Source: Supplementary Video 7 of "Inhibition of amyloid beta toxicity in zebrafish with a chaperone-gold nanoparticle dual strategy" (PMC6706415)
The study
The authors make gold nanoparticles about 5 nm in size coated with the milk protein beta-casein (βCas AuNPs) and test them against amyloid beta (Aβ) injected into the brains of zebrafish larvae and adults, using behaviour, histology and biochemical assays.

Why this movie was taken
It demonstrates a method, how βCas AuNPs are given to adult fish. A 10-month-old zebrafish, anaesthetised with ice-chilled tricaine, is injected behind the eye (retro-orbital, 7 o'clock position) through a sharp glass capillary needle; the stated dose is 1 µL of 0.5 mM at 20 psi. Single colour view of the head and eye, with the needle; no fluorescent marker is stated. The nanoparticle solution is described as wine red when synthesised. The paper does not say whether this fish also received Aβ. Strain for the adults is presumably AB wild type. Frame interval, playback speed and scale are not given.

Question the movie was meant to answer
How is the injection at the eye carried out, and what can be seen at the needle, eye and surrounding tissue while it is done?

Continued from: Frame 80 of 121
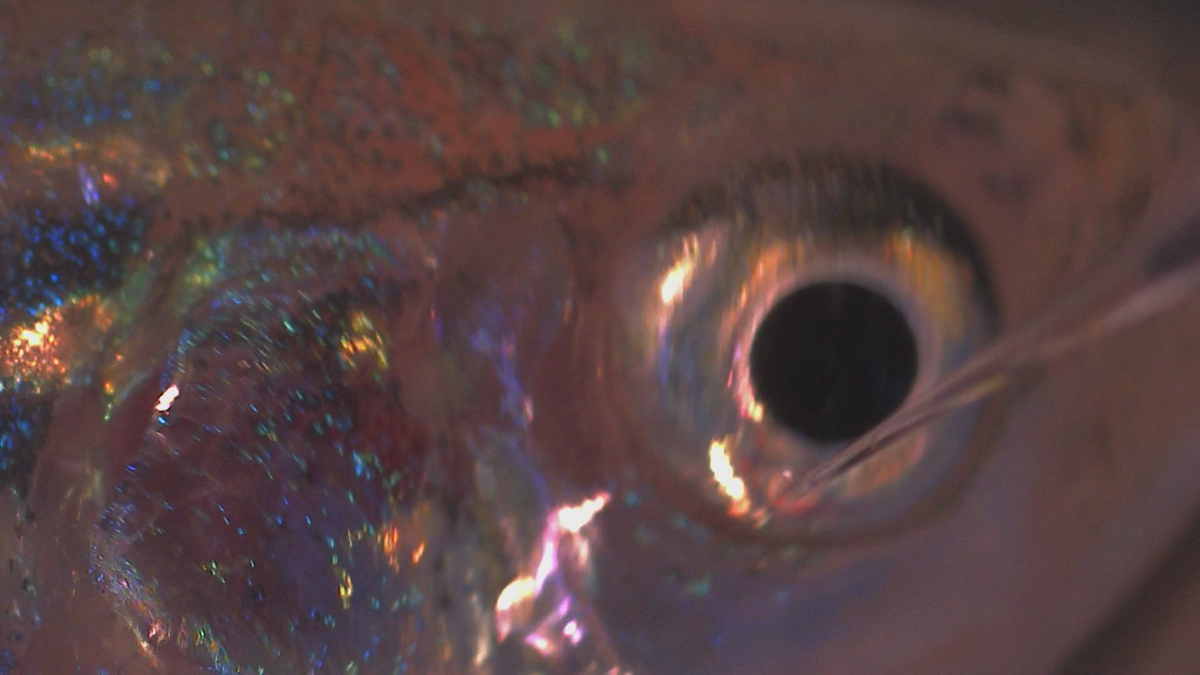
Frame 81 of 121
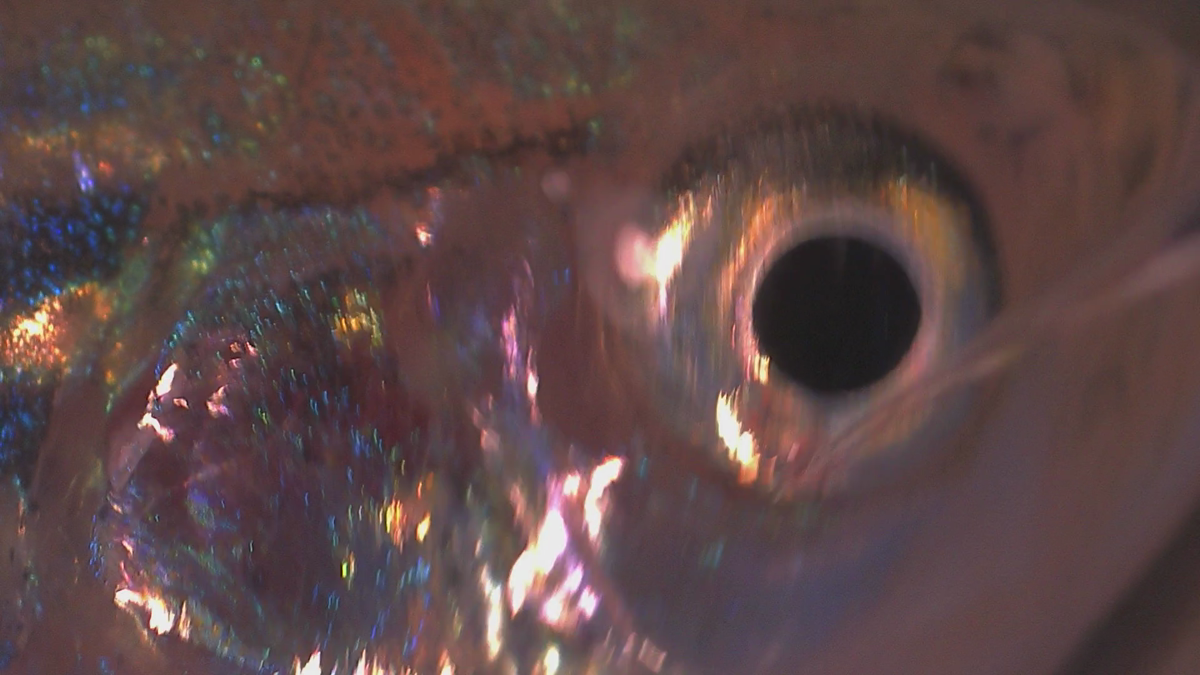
The head is abruptly lifting or rolling, carrying the eye dorsally within one frame step by more than a quarter of a pupil width. Skin around the orbit and on the cheek makes about three quarters of the pupil's rise, so the globe mostly travels with the head; pupil and dorsal rim go a little farther, which fits a small recoil of the globe in its socket. The gill cover moves less than half as far but brightens at new places, as its guanine-bearing iridophores and wet surface meet the light at a new angle. Needle force or handling probably drives this; a residual reflex twitch or gill-cover movement is possible if anaesthesia is incomplete.

The pale patch at the posterior eye edge brightens and rounds at the same moment. It is the same reflection seen there since the start, now on a surface tilted differently, so it gives no evidence of buckled tissue.

The capillary's dark core disappears as the shaft blurs and pales, which favours refraction over retained solution but cannot exclude emptying. The reddish patch looks smeared and fainter rather than enlarged, and the globe stays full, so this jolt provides no evidence of delivery or bleeding.

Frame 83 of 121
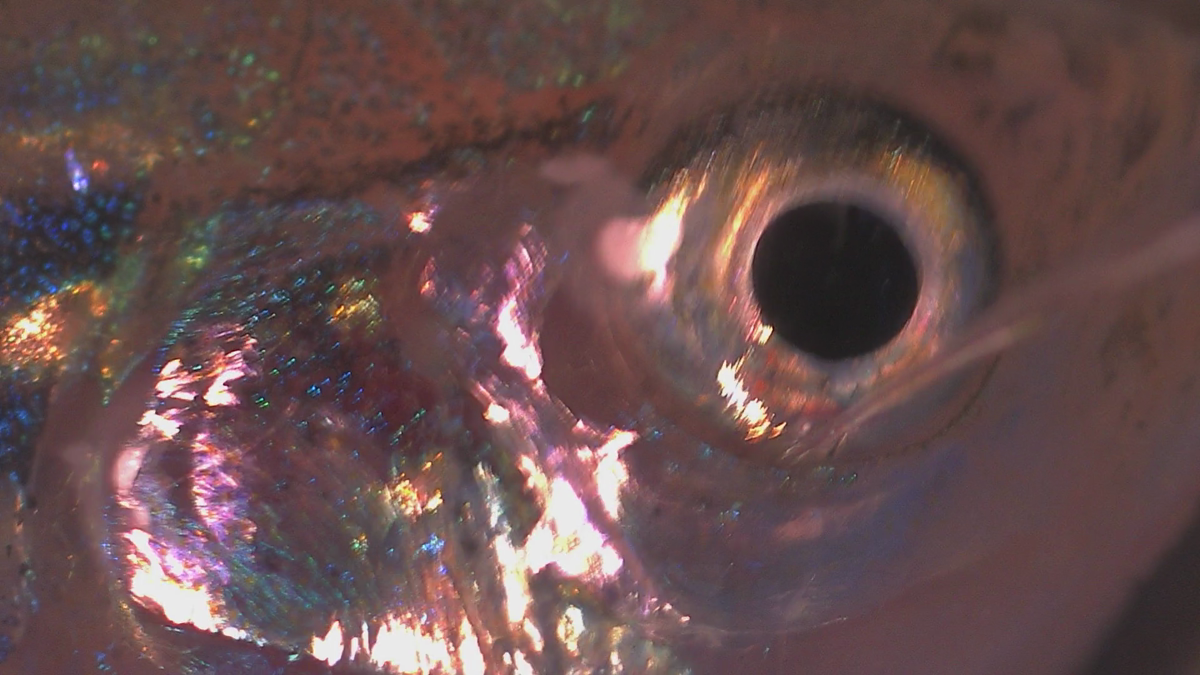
The whole head finishes its jolt by rolling, then settles, bringing the lower cheek toward the viewer. Nearly all of the rise comes in the first frame step. Cheek and ventral orbital rim travel farthest, pupil and dorsal rim less and by nearly equal amounts, the gill cover about half as far as the pupil and the trunk hardly at all. That gradient fits a head rolling on the body with the globe carried along; the globe is not turning dorsally within its socket. Handling or needle force could drive it.

The capillary stays almost fixed while the eye moves past it, leaving its tip close to the ventral rim. Tissue firmly held by the tip should resist this, so either it is sliding within soft tissue or it lies on the surface.

The pale patch at the posterior eye edge enlarges, and another broadens just dorsal to it, while the gill cover brightens too. Because the first patch has been present throughout, reflection from a tilted, wet surface is much likelier than fluid raising the skin. The reddish iris patch sharpens as motion blur subsides, without spreading. The pupil stays dark and the globe full, so delivery remains unproven.

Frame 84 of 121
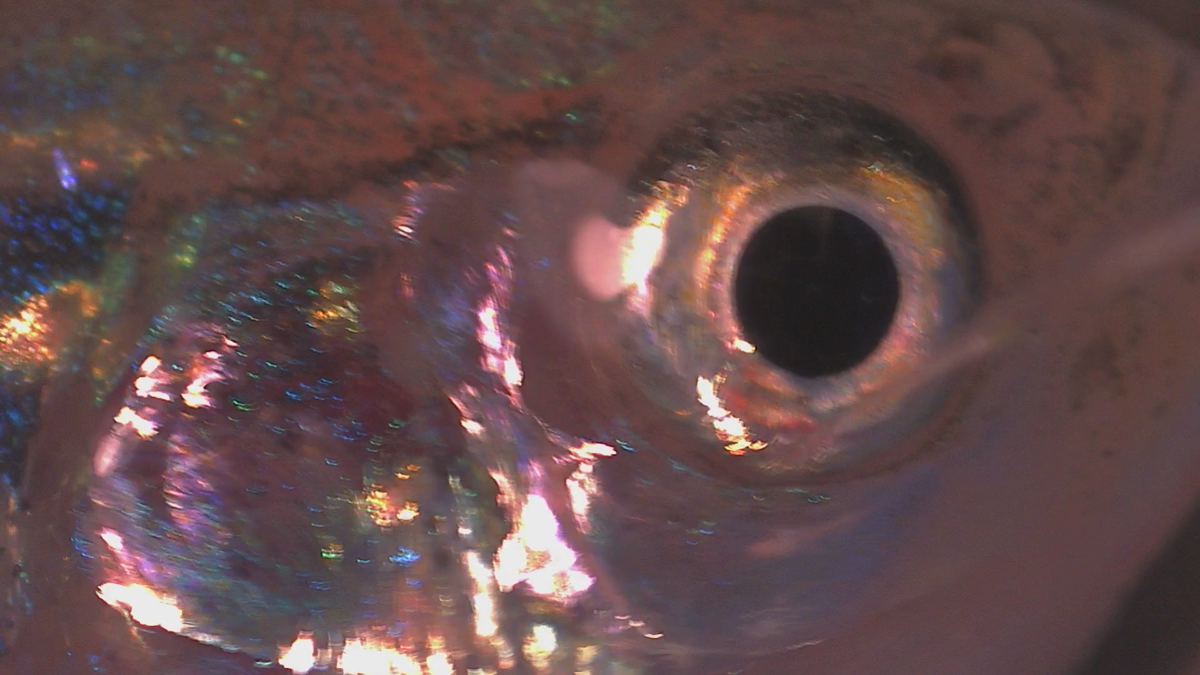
The jolted head is now swinging back, tilting snout-downward while shifting tailward. The eye moves tailward and ventrally, the trunk hardly moves dorsoventrally, and the lower cheek and gill cover move tailward two to three times as far as the trunk, as expected when the head pivots nearly as a unit. Curved smears of iridophore glints on the cheek support this rotation. Release of the handling load or a tailward push from the needle could drive it; an active twitch under incomplete anaesthesia remains possible.

The capillary shaft shifts less than the eye, and its fine end over the ventral iris fades. The tip may be starting to leave the tissue and lift out of the plane of focus, or motion may hide it.

The pale patches at the posterior eye edge travel with the head and grow rounder while the gill cover's flashes shrink, as expected if differently sloped wet surfaces meet the same light in turn; none is wine-red. The reddish iris stripes sharpen without spreading and the globe stays full, so delivery remains unproven.

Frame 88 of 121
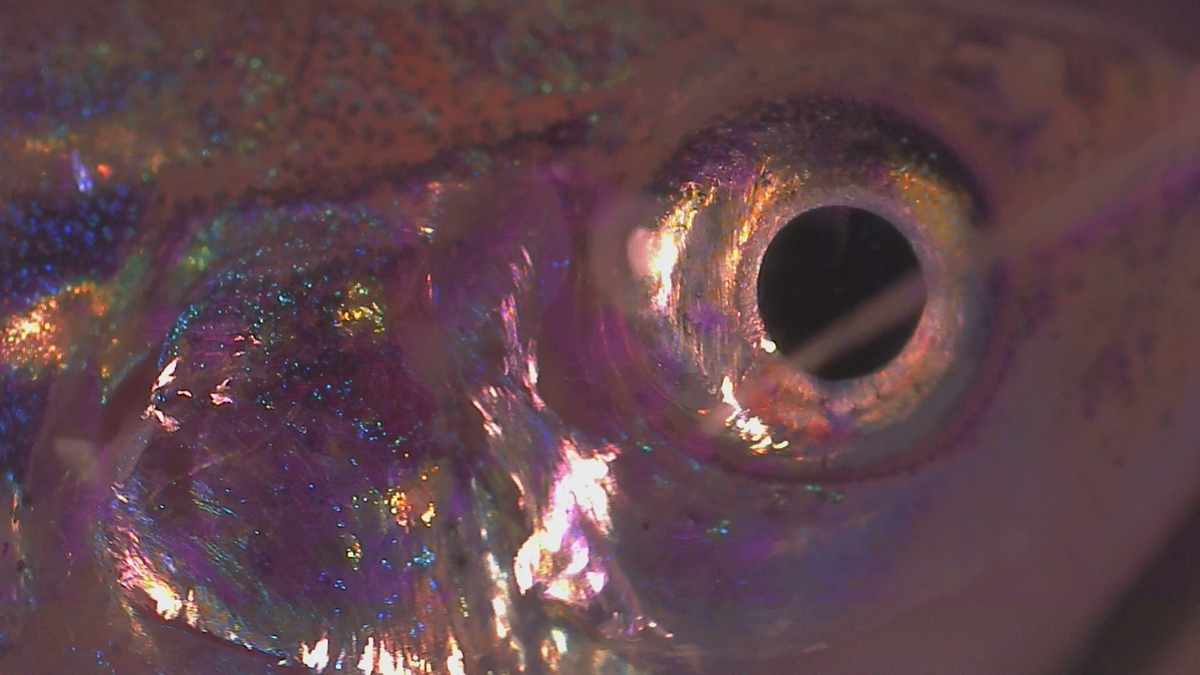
The capillary is being withdrawn from the eye. Its fine end fades from the ventral iris, then the shaft shortens to the anterior eye rim while the head stays nearly still. In the last step it lies across the pupil as a broad blur, which fits a needle lifted above the eye and out of focus; its end over the ventral-posterior iris is therefore no sign of re-entry. Head and eye shift snoutward together in the same step, undoing the preceding tailward swing, and the abruptness could hide unrecorded time.

A purplish tint lies over orbit, cheek, gill cover and the line of the needle in that final frame. Gold particles of about 5 nm absorb green light, so the hue could fit them, but the tint ignores vessel paths and tissue boundaries. A similar cast came and went within one frame much earlier, so colour flicker in the recording is likelier than spilled dose.

The reddish ventral patch changes in this step: its stripes fill into a more even red area, about half again as large. A small bleed or trapped dose where the needle had been is possible, but the iris also meets the light differently after the shift. The globe stays full, without spreading blood.

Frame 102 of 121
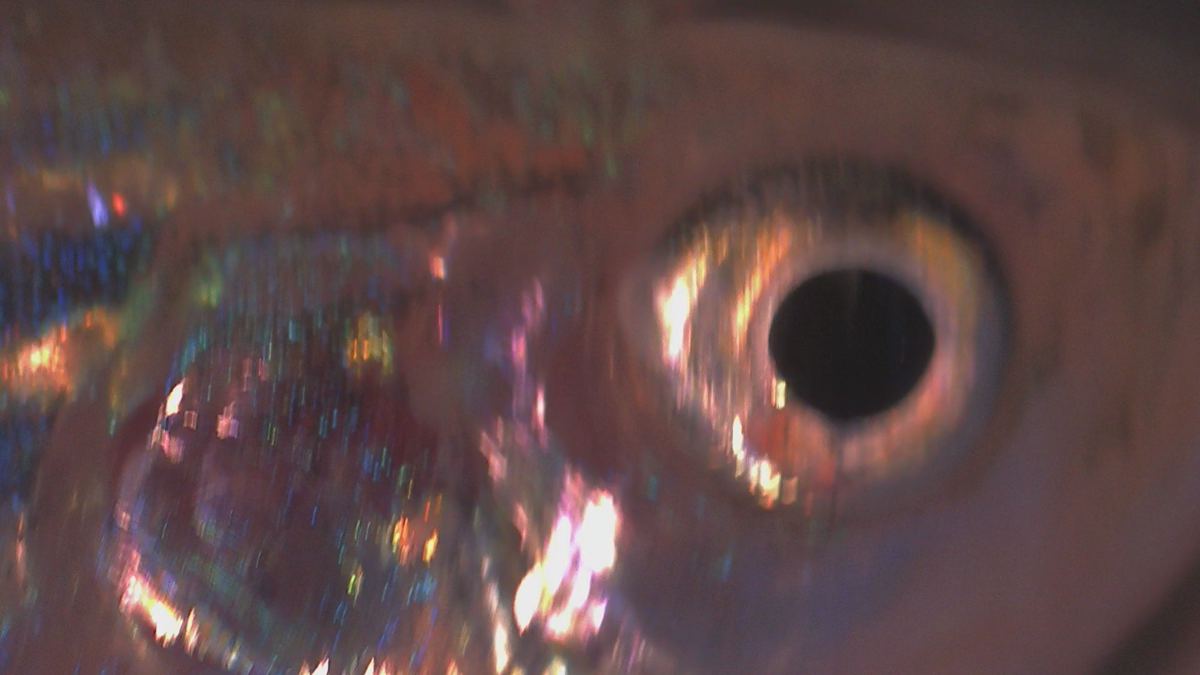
The capillary has left the eye, and the globe stays full with a clear, dark pupil: no collapse, no leak at the ventral site and no spreading haemorrhage. It still crosses the pupil early on as an out-of-focus shadow, then lifts past the dorsal rim and out of view. The purple tint vanishes across the whole head in one frame, returns faintly for one more, then disappears. A gold film should linger or drain locally, so this was colour flicker and not dose.

The reddish patch beside the ventral pupil stays as filled as it had just become, neither growing nor fading. Native blood or pigment lit differently, or a minor contained bleed, would both fit. The slight ventral point of the pupil and the dark line beneath it were already visible near the start, before the globe was pushed down, so they are probably the seam of the embryonic choroid fissure and not injury.

With no needle in view, the head rises and sinks gently, then head and trunk jolt ventrally at the end. The pupil looks flattened only because it is blurred along the motion. Handling or a twitch under light anaesthesia could drive this. Delivery remains unproven.

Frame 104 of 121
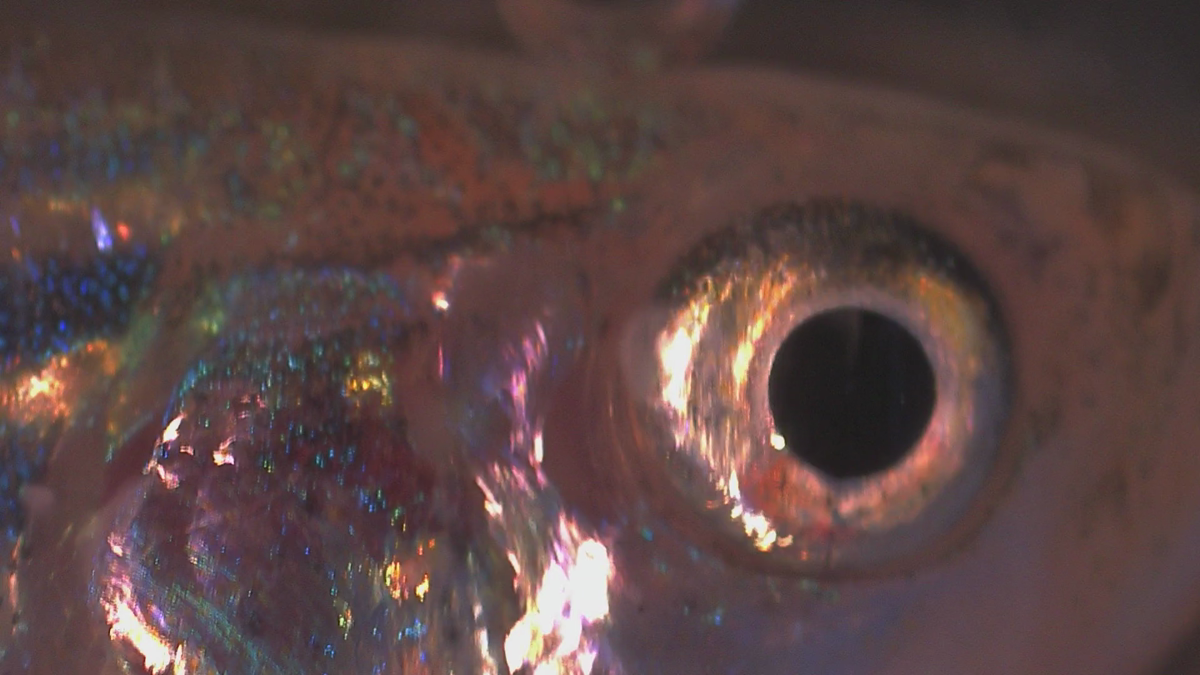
The untouched head is still swinging ventrally, snout-downward, at an even pace. The eye and snout travel farther than the gill cover, and the trunk least, so the head is pivoting on the body with the globe carried along, not rotating in its socket. No needle is visible, so handling off view or the fish settling passively is likely; a twitch remains possible, but the gill cover shows no separate beat.

As the smearing clears, the pupil turns out to be round, so its flattening during the jolt was the blur of a fast-moving dark pupil against the bright iris. This gives no sign of iris constriction or globe collapse.

The reddish patch keeps its place beside the ventral seam, with small red specks near the seam, fitting iris vessels or a minor bleed. Nothing spreads and no wine-red residue appears, so delivery remains unproven.

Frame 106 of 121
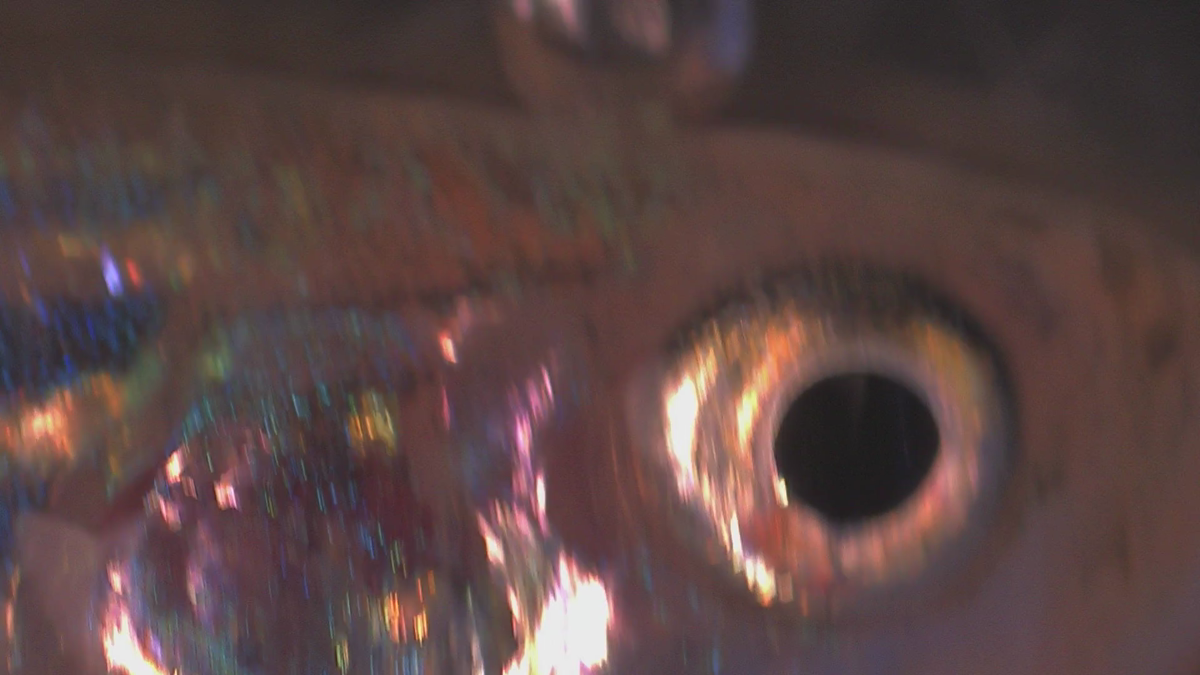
The whole fish keeps being carried ventrally while the snout continues to tilt down. Step size hardly changes from the swing before, and the trunk again drops about two thirds as far as the eye, the gill cover about three quarters, so the same passive movement is simply continuing. The rounded, glassy body at the dorsal head, probably a water drop or bubble, travels too. With no needle in view, a shift of the fish's support or handling off view fits best.

Pale tissue at the rear edge of the gill cover, perhaps its soft opercular membrane or the pectoral fin base, broadens progressively. A breathing or fin movement would show that brainstem motor output persists under tricaine, but passive displacement could do the same.

The pupil flattens again as iridophore glints streak, which supports motion blur over constriction. The globe stays full, and the reddish patch keeps its place without visible spread, so delivery remains unproven.

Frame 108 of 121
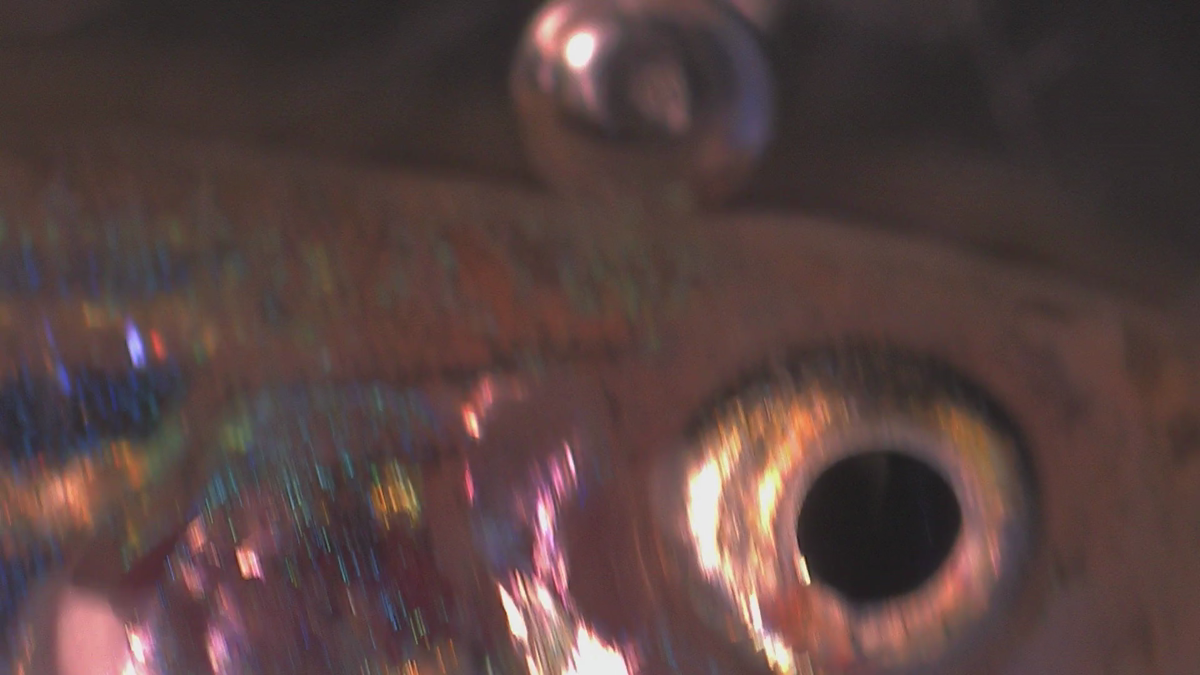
The whole fish keeps being carried ventrally and slightly snoutward, now almost without rotating. The pupil, dorsal eye rim, gill cover and trunk stripes cover similar distances, so the globe is riding in its socket, and the extra snout-down tilt has largely stopped. The drop speeds up in the second step, so the body is not yet settling. No needle is in view, and this shared motion fits a shift of the fish's support, or handling off view, better than a muscle twitch, which would probably bend the trunk.

The pale tissue behind the gill cover brightens and turns pinker but travels with its surroundings, and the opercular glints keep their spacing. That weakens my suggestion of a breathing or fin movement; wet membrane meeting the light at a new angle is likelier.

The reddish patch stays beside a slight irregularity in the ventral pupil margin. The pupil showed the same ventral point early on, before the globe was pushed, so the closed choroid fissure explains it better than injury. The globe remains full, without spreading blood or wine-red solution.

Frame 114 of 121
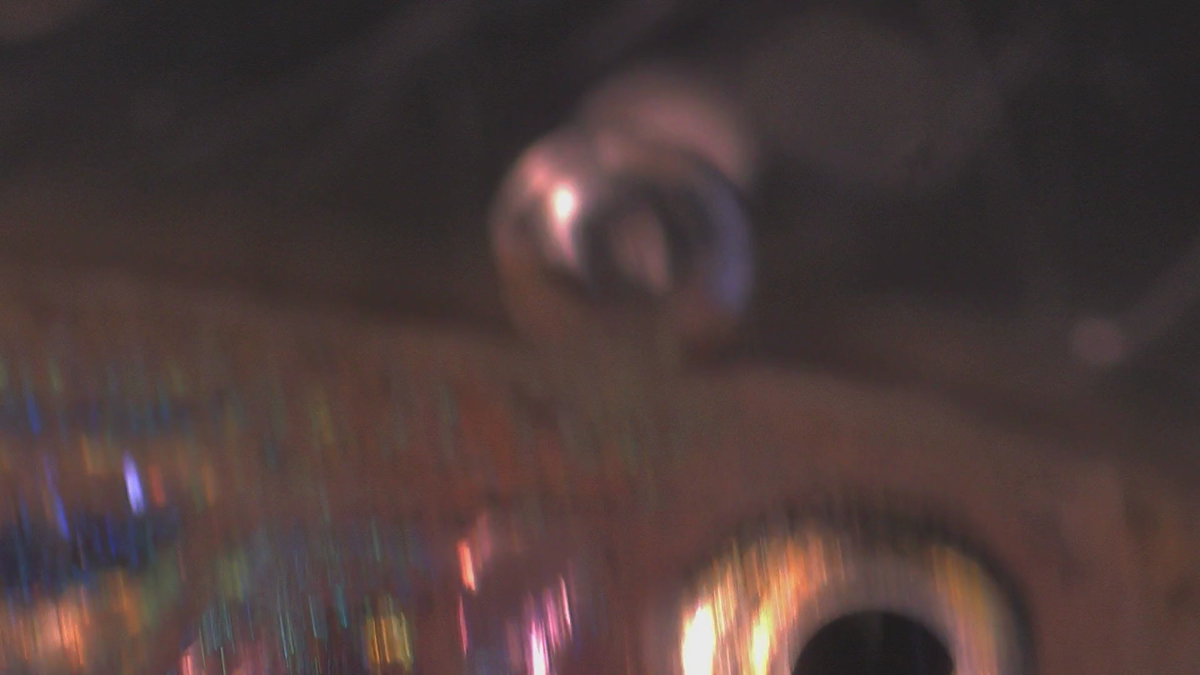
The anaesthetised fish is still being carried passively ventrally, and its whole body is leaving view. The eye drifts, steps down with a brief tailward shift, nearly pauses, then drops abruptly in the final step. Gill cover, dorsal head and trunk travel similar distances without the trunk bending. In that last drop a blurred speck in the background keeps its height, so the fish itself is descending and the camera is not; the pale bodies beside the drop on the head sink with it and are probably attached to it or reflected in it. Movement by handling, or of whatever holds the fish, fits better than a twitch.

The iris stays relaxed or unchanged: the pupil looks round whenever the fish slows, flattens during ventral motion and narrows briefly during the tailward shift. That direction-dependent change strengthens motion blur over constriction. The pupil's dark interior shows no new clouding, and the dorsal globe keeps its curve.

The reddish patch and ventral injection site pass out of view midway, so later bleeding or leakage there cannot be judged. No wine-red solution appears on the remaining tissue, leaving delivery unproven.

